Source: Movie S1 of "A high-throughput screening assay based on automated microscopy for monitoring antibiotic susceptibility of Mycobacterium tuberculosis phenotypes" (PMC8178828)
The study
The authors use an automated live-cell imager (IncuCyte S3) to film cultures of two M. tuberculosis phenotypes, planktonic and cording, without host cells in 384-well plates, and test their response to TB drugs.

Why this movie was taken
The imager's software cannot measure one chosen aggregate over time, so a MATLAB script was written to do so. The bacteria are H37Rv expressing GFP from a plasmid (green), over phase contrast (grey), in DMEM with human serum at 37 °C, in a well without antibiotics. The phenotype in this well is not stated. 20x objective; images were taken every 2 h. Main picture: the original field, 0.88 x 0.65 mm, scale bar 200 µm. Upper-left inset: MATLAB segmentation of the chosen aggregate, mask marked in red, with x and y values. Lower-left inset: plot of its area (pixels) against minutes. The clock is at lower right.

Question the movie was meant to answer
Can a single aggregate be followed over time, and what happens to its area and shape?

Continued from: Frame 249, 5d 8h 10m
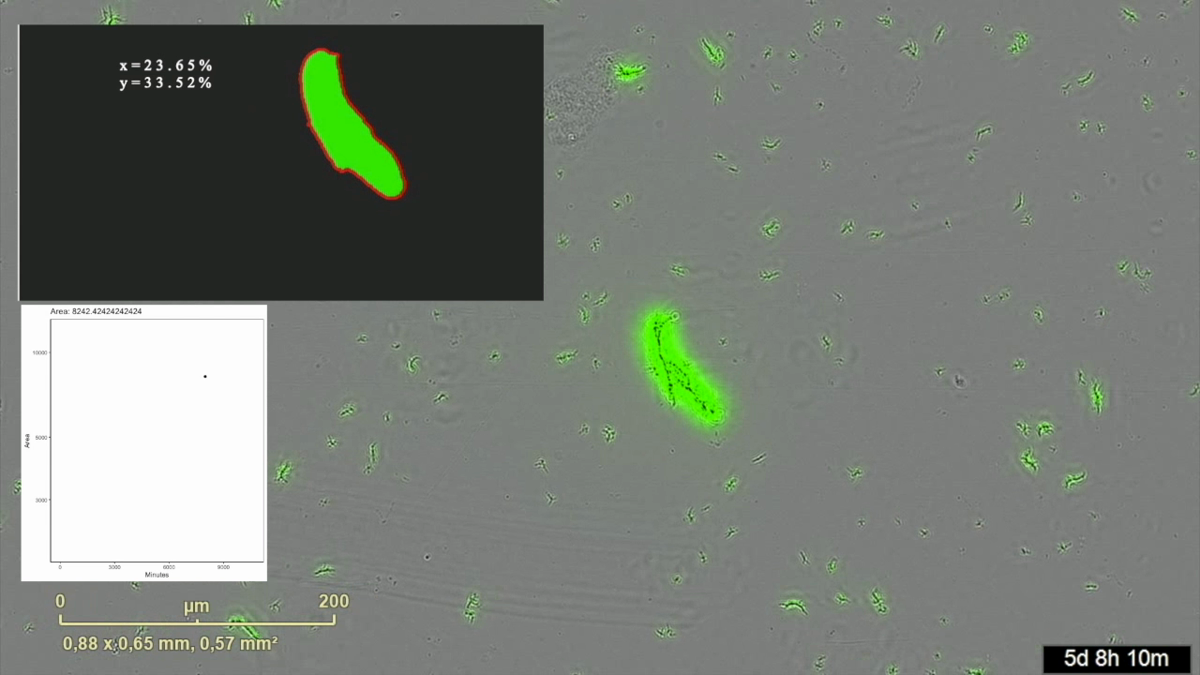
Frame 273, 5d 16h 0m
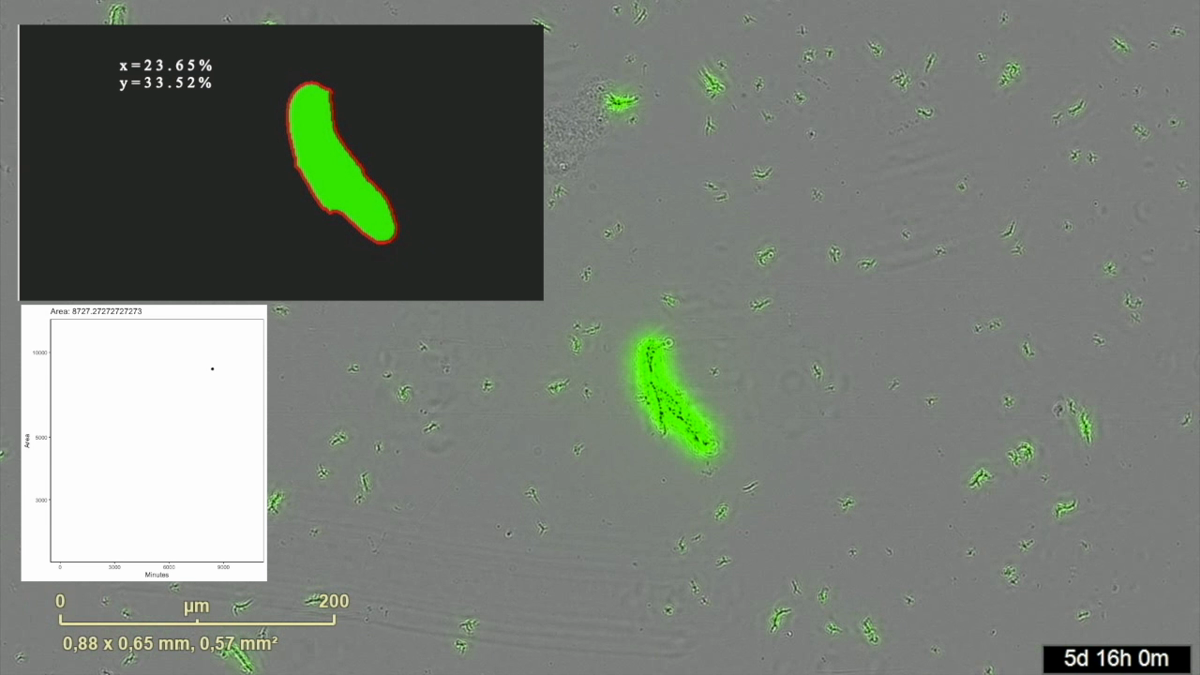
The cord is still growing as sister rods stay bound. Over almost eight hours its mask becomes about 7% longer and 8-9% wider, so its area rises by about 17%, well above flicker. The GFP outline lengthens too, and the bend and branching dark strands persist while fine dark texture reaches more of the bundle's width. Rods are probably adding length and piling up side by side at the same time. At this pace the projected area would double in about 35-40 h, a little slower than before.

Faster changes come from passive transport. By 5d 10h a small cluster beside the cord has jumped about 35 µm toward it, and from 5d 12h it is no longer seen separately. It may have stuck to the cord or been carried off, so captured bacilli could add to cord biomass alongside division, although the mask shows no jump at that point. In the last two hours another multi-rod cluster, well to the cord's side, moves some 20-25 µm away from its neighbours, after a smaller move two hours earlier, far too fast for polar growth. The GFP-negative speck also drifts, while the cord holds its place among most neighbours, suggesting firmer settling.

The printed area gains exactly four more ramp steps, one per new image, so it still does not measure growth.

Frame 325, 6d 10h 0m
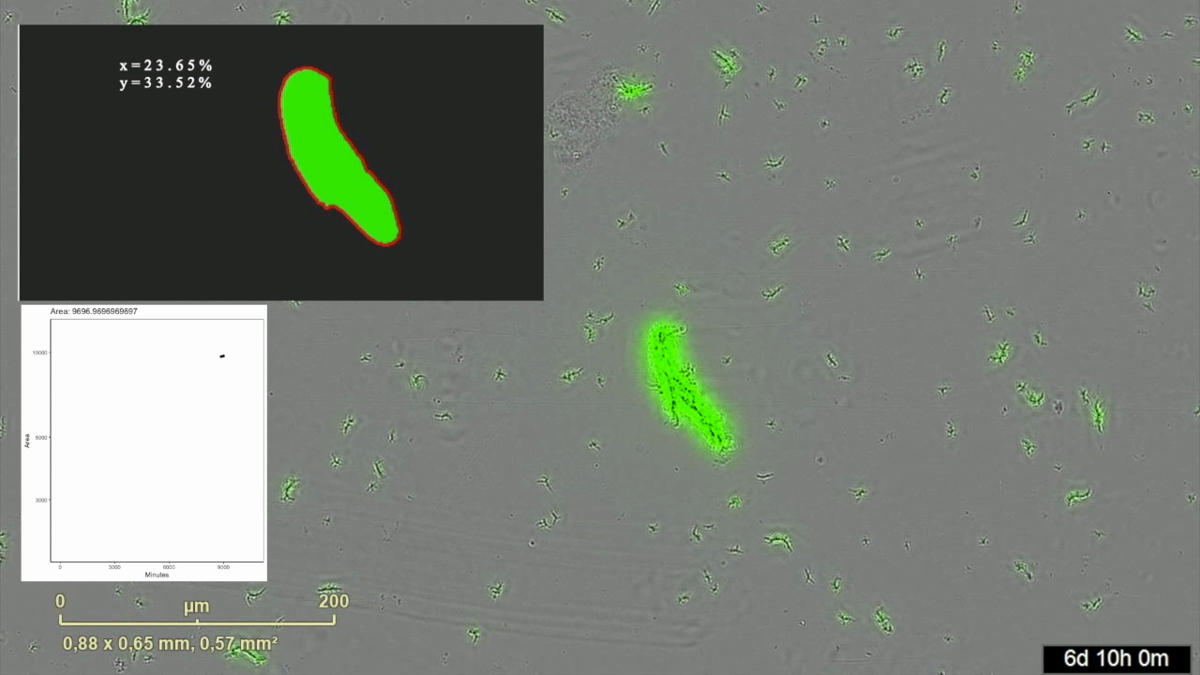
The cord keeps growing in both dimensions. By the latest mask update it is about 11% longer and 12-13% wider than at 5d 16h, with area up by about a quarter. The broader half, toward its blunter end, widens visibly. The GFP outline lengthens by roughly 7%. The dark strands look finer and spread across more of the cord, probably because dividing rods buckle into new side bundles while staying stuck to their sisters. The area would now double in almost 50 h, against about 30 h around days 3 and 4, so projected spreading is slowing; growth hidden in depth or crowding could explain this. The bend and side bump persist, with no visible shedding.

Several small clusters also splay into star-like groups of rods. Two multi-rod clusters well to the cord's side travel about 30 and 80 µm relative to their neighbours, mostly before 6d 0h, then largely stop. A curved cluster moves some 50 µm toward the cord between 5d 16h and 5d 20h, then mostly turns in place. They were probably carried passively and then settled again. In the final image a star-like cluster overlaps the cord's concave flank; whether it is attached there or only passing cannot yet be judged.

The printed area adds eight more ramp steps, still not measuring biomass.

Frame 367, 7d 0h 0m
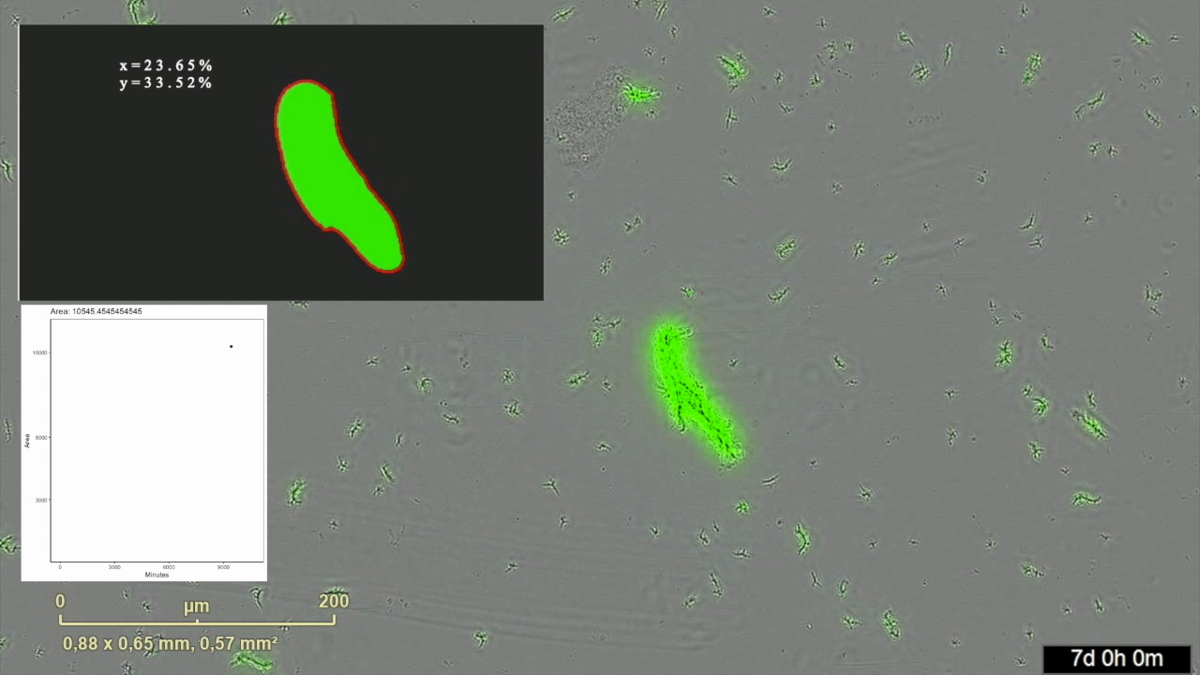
The cord is still growing as a bound bundle. Over 14 h its mask becomes about 7-8% longer and about 10% wider, and its area rises by nearly a fifth in small steps spread over the whole interval. The area would double in roughly 60 h, so projected spreading continues to slow. Fine dark texture fills more of the cord, perhaps because its rods pile into a deeper, more folded bundle, though focus could contribute. The bend and side bump persist.

Small clusters remain weakly anchored. The star-like cluster overlapping the cord's flank at 6d 10h is gone by 6d 12h, and the cord keeps its shape, so even direct overlap with the cord did not lead to lasting capture. At 6d 14h a similar cluster lies just off the cord's opposite side; by 6d 16h a cluster like it sits about 50 µm farther off beside a stationary neighbour, stays there for several hours, and then moves some 40 µm away. If these are one cluster, it is passing from contact to contact. This weakens the suggestion that the cord gains bacilli by capture and favours division. Other clusters turn in place, probably pushed by medium flow, while keeping their multi-rod shapes.

The printed area adds seven more ramp steps, still not measuring biomass.

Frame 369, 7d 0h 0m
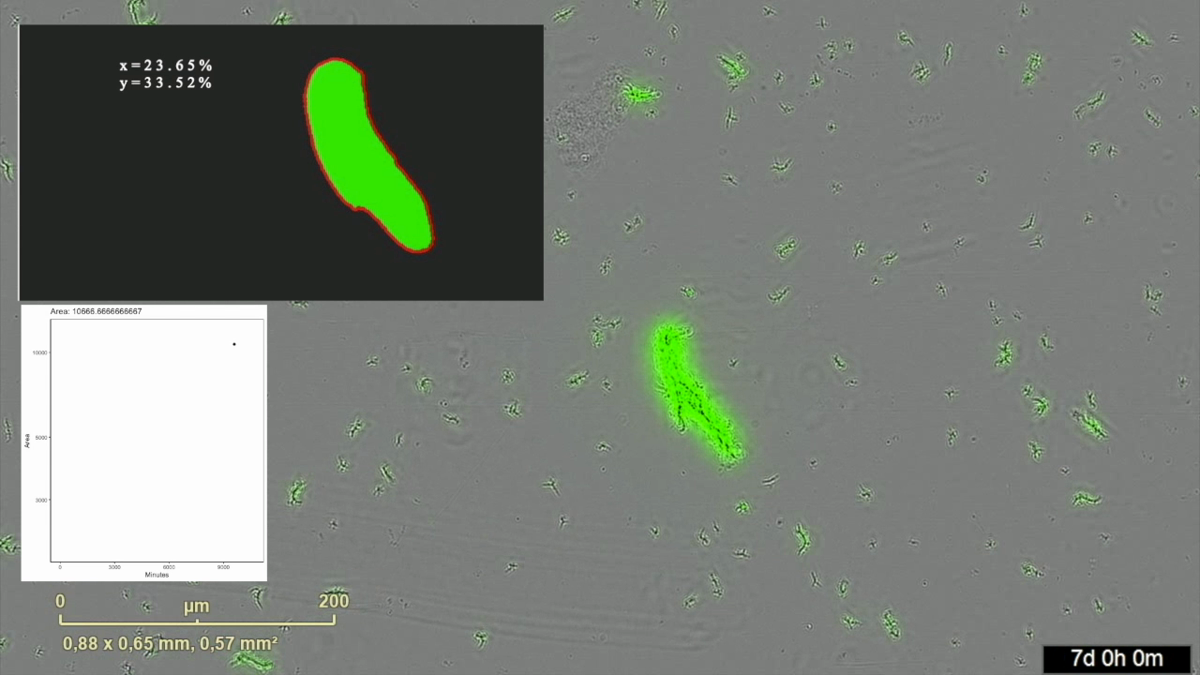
The bacteria show no visible change. The clock stays at seven days, and the cord, its fine dark strands and the neighbouring star-like clusters keep the same shapes and places. This interval therefore says nothing about growth, shedding or adhesion.

Only the analysis updates. The mask jumps about a quarter of its own width-and-length span while the imaged cord stays still, so the jump is not bacterial movement; it probably reflects the delayed tracking seen around day 5, with the mask catching up to an image already on display. Its bend, broader half and side bump persist, and its 1–2% size difference is within segmentation flicker. The mask described in the last note may thus have belonged to a slightly earlier image, which makes its growth interval uncertain by about one 2 h step but leaves the slow lengthening trend intact.

Reported area gains one more ramp step, to 10,667, without any new biomass visible in the field.

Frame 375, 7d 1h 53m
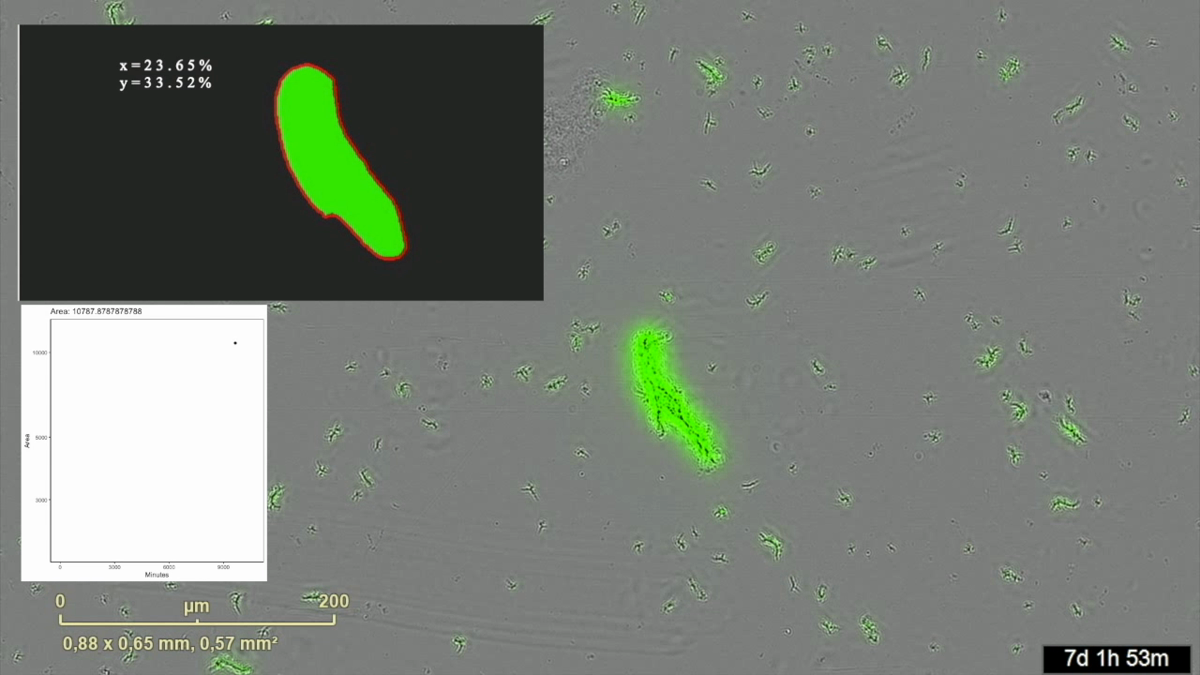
The cord stays bound and shows no measurable growth, as expected when under two hours is a small part of a typical one-day doubling. Its bend, side bump and fine dark strands persist, and the mask differs by only 1–2% in length, within flicker.

The bacterial event is passive transport. One small multi-rod cluster on the inset side of the cord moves roughly 35 µm relative to its stationary neighbours between successive images and now lies between two of them. Polar growth cannot carry non-motile rods so far so quickly, so medium flow or plate movement probably carried a weakly attached cluster. It arrives intact, again suggesting that sister rods hold each other more firmly than the well floor. Whether it will stick there cannot yet be judged.

The cord, most clusters and the granular patch share a shift of about 16 µm, favouring repositioning. The mask follows that shift later, supporting delayed tracking, and the area gains one more ramp step.

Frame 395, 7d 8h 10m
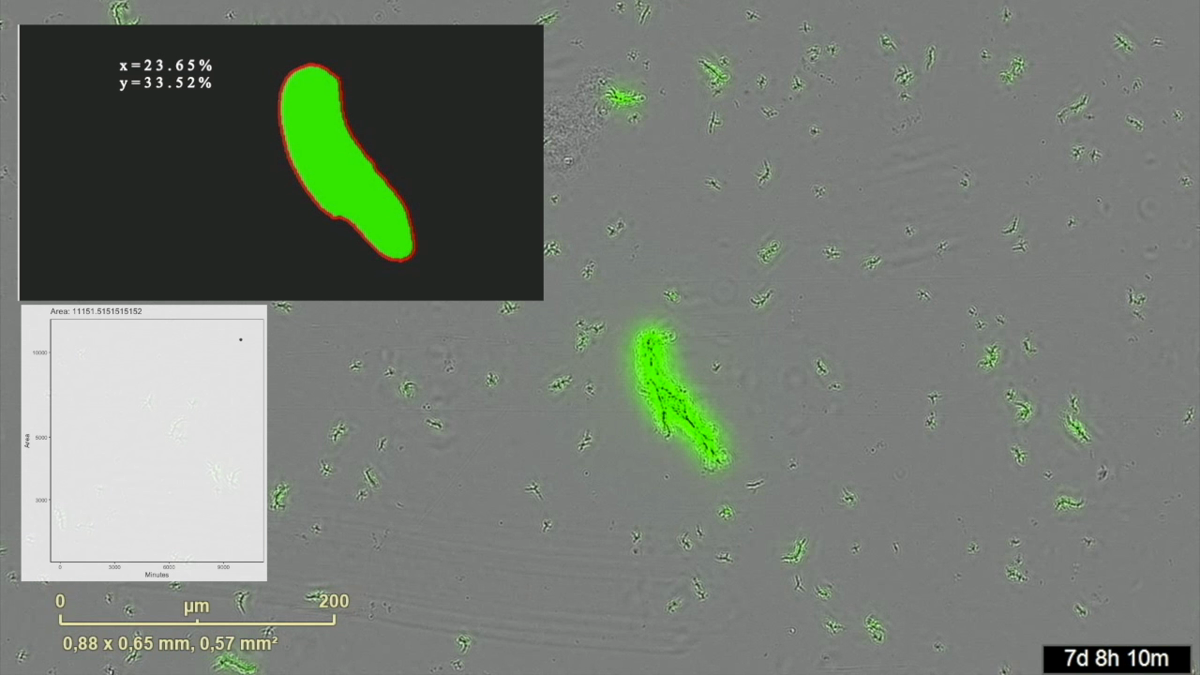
The cord remains a bound bundle and is still spreading slowly: over six hours its mask is about 1-2% longer and slightly wider, and its area is up by about 5%. That is only a little above segmentation flicker, but it continues the slow trend, and the GFP outline, bend and branching dark strands barely change. It fits slow polar elongation with sister rods held by their envelopes; the side bump flattens only at the last update, so it is not a reliable shape change.

Weakly attached clusters keep moving passively. The cluster that had just arrived between two neighbours beside the cord is no longer seen there by 7d 4h, so that contact evidently did not hold, again favouring division over capture as the source of biomass. By 7d 8h another small cluster has arrived against a stationary neighbour beside the cord. Between 7d 6h and 7d 8h, a curved multi-rod cluster below the cord also turns sharply and shifts some 15-20 µm while most neighbours share only a few micrometres of drift. Medium flow or plate handling probably moved it, because polar growth is far too slow.

The printed area gains three more ramp steps, still not measuring biomass.

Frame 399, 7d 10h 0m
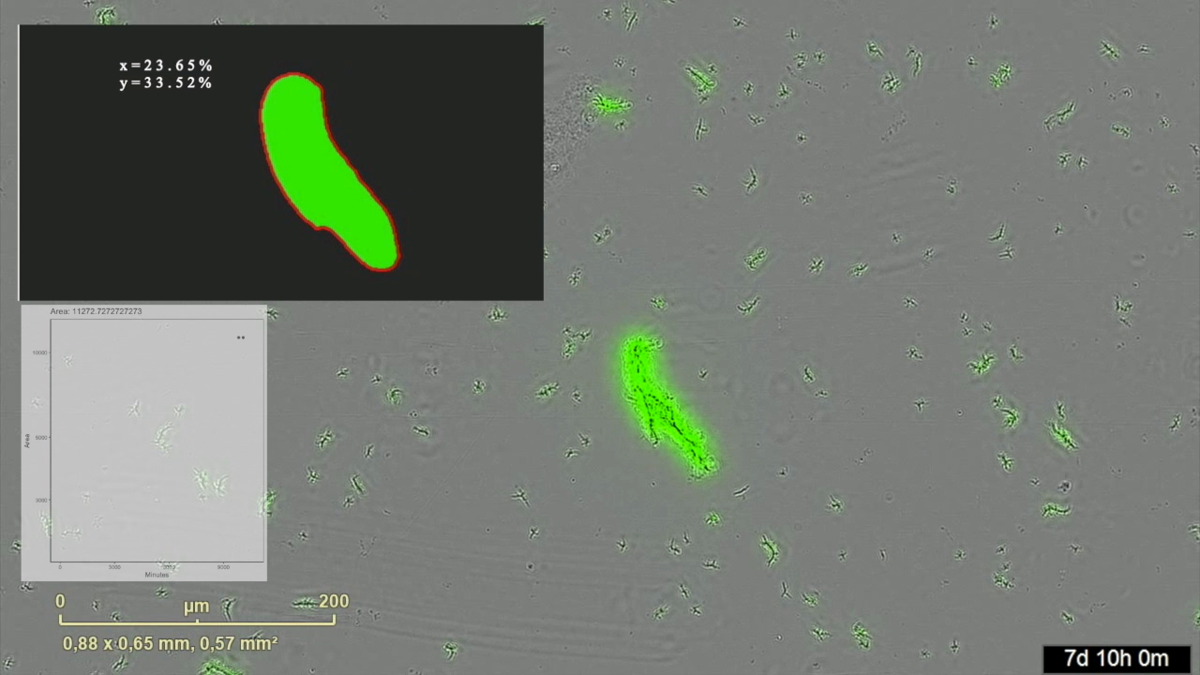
The cord remains a bound bundle with no measurable growth, as expected when two hours is a small part of a typical one-day doubling. Its bend, side bump and branching dark strands persist. The mask's length and width differ by no more than segmentation flicker, and no bacilli visibly detach.

The one bacterial event is again passive. The multi-rod cluster below the cord, which had just turned and shifted, moves roughly another 10–15 µm relative to its neighbours and seems to reorient, while keeping its splayed form. Medium flow or plate movement probably nudged it a second time, so it has not re-anchored firmly. The cord holds its place and tilt, consistent with firmer settling.

The cord, most neighbours and the granular patch share a shift of about 12 µm, favouring repositioning. The mask then jumps in the same direction, by about the distance expected at the inset's magnification, strengthening the case for delayed tracking. Reported area gains one more ramp step, still not measuring biomass.

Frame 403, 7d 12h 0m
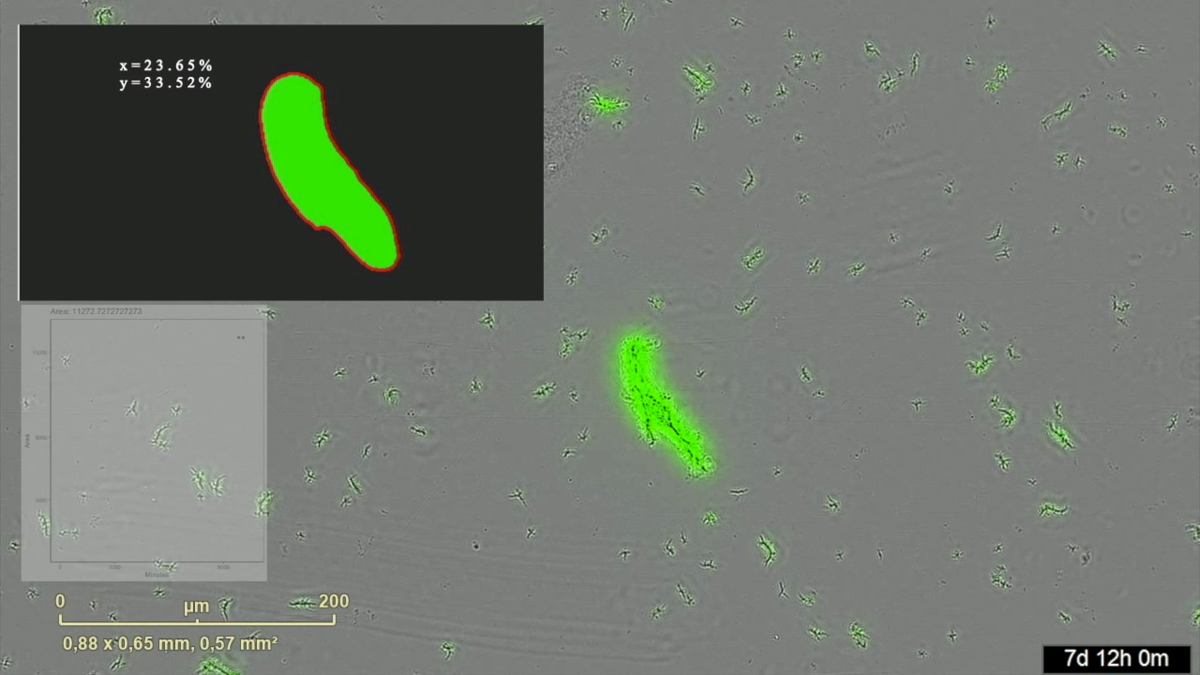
The cord stays bound and settled with no measurable growth, as expected over two hours of a roughly one-day doubling. Its GFP outline, bend and branching dark strands persist, and no bacilli visibly detach. The multi-rod clusters below it keep their splayed forms and places, so the recent passive movement there has paused, although this does not show that they have re-anchored.

The cord and most neighbours share a shift of only about 2–4 µm, probably repositioning. One small cluster on the inset side of the cord moves perhaps a few micrometres differently, too little to call an event.

The mask and reported area do not update with this new image, and the area stays at 11,273, so their constancy is not evidence that growth has stopped. As the plot fades, star-like and curved clusters show more clearly beneath it; they were already there and are not new growth.

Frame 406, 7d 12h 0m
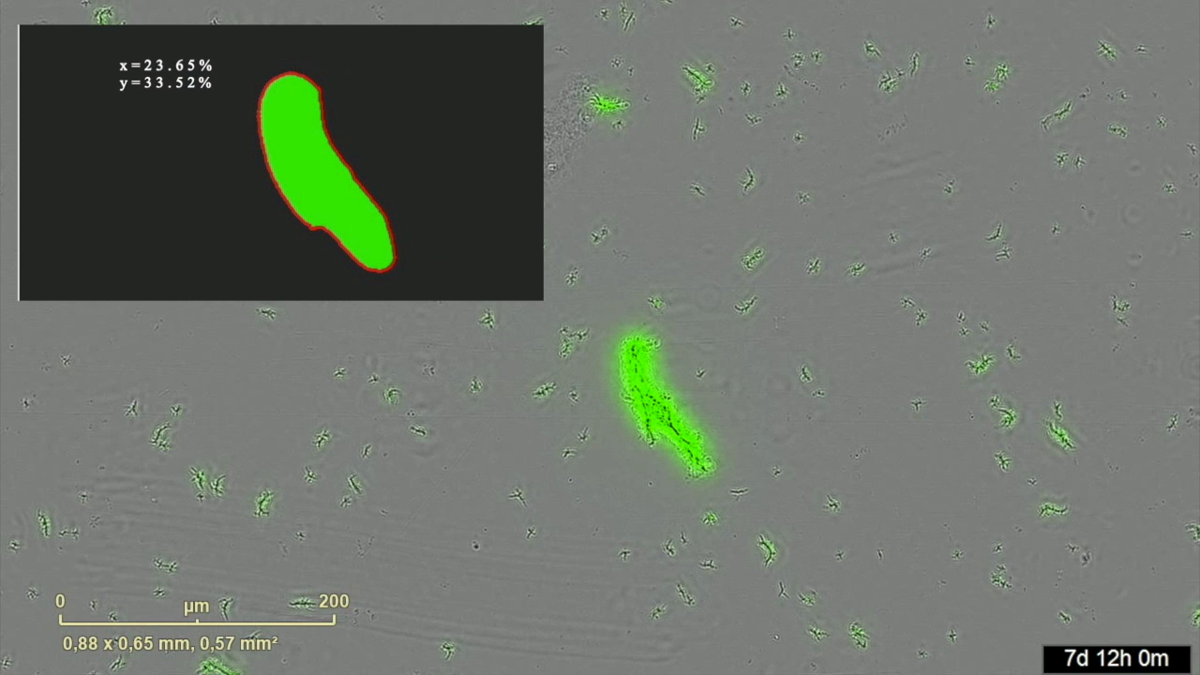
The bacteria show no visible change: the clock is still at 7d 12h, and the cord keeps its bend, branching dark strands and GFP outline, while its neighbours keep their places and shapes. This interval therefore says nothing about growth, shedding or adhesion.

Only the analysis catches up. The mask moves slightly, in line with the small repositioning already present in the image, and its length and width stay within segmentation flicker. Reported area gains one more ramp step, to 11,394, before the plot fades out, so this last value also does not measure biomass.

With the plot gone, the smaller clusters can be compared without its veil. The curved cluster and the paired splayed bundles carry clear GFP, whereas several of the smallest star-like groups look nearly GFP-free. Thinner groups probably just hold fewer fluorescent rods in the light path, although lower expression or plasmid loss is possible, so weak GFP alone should not be read as death.

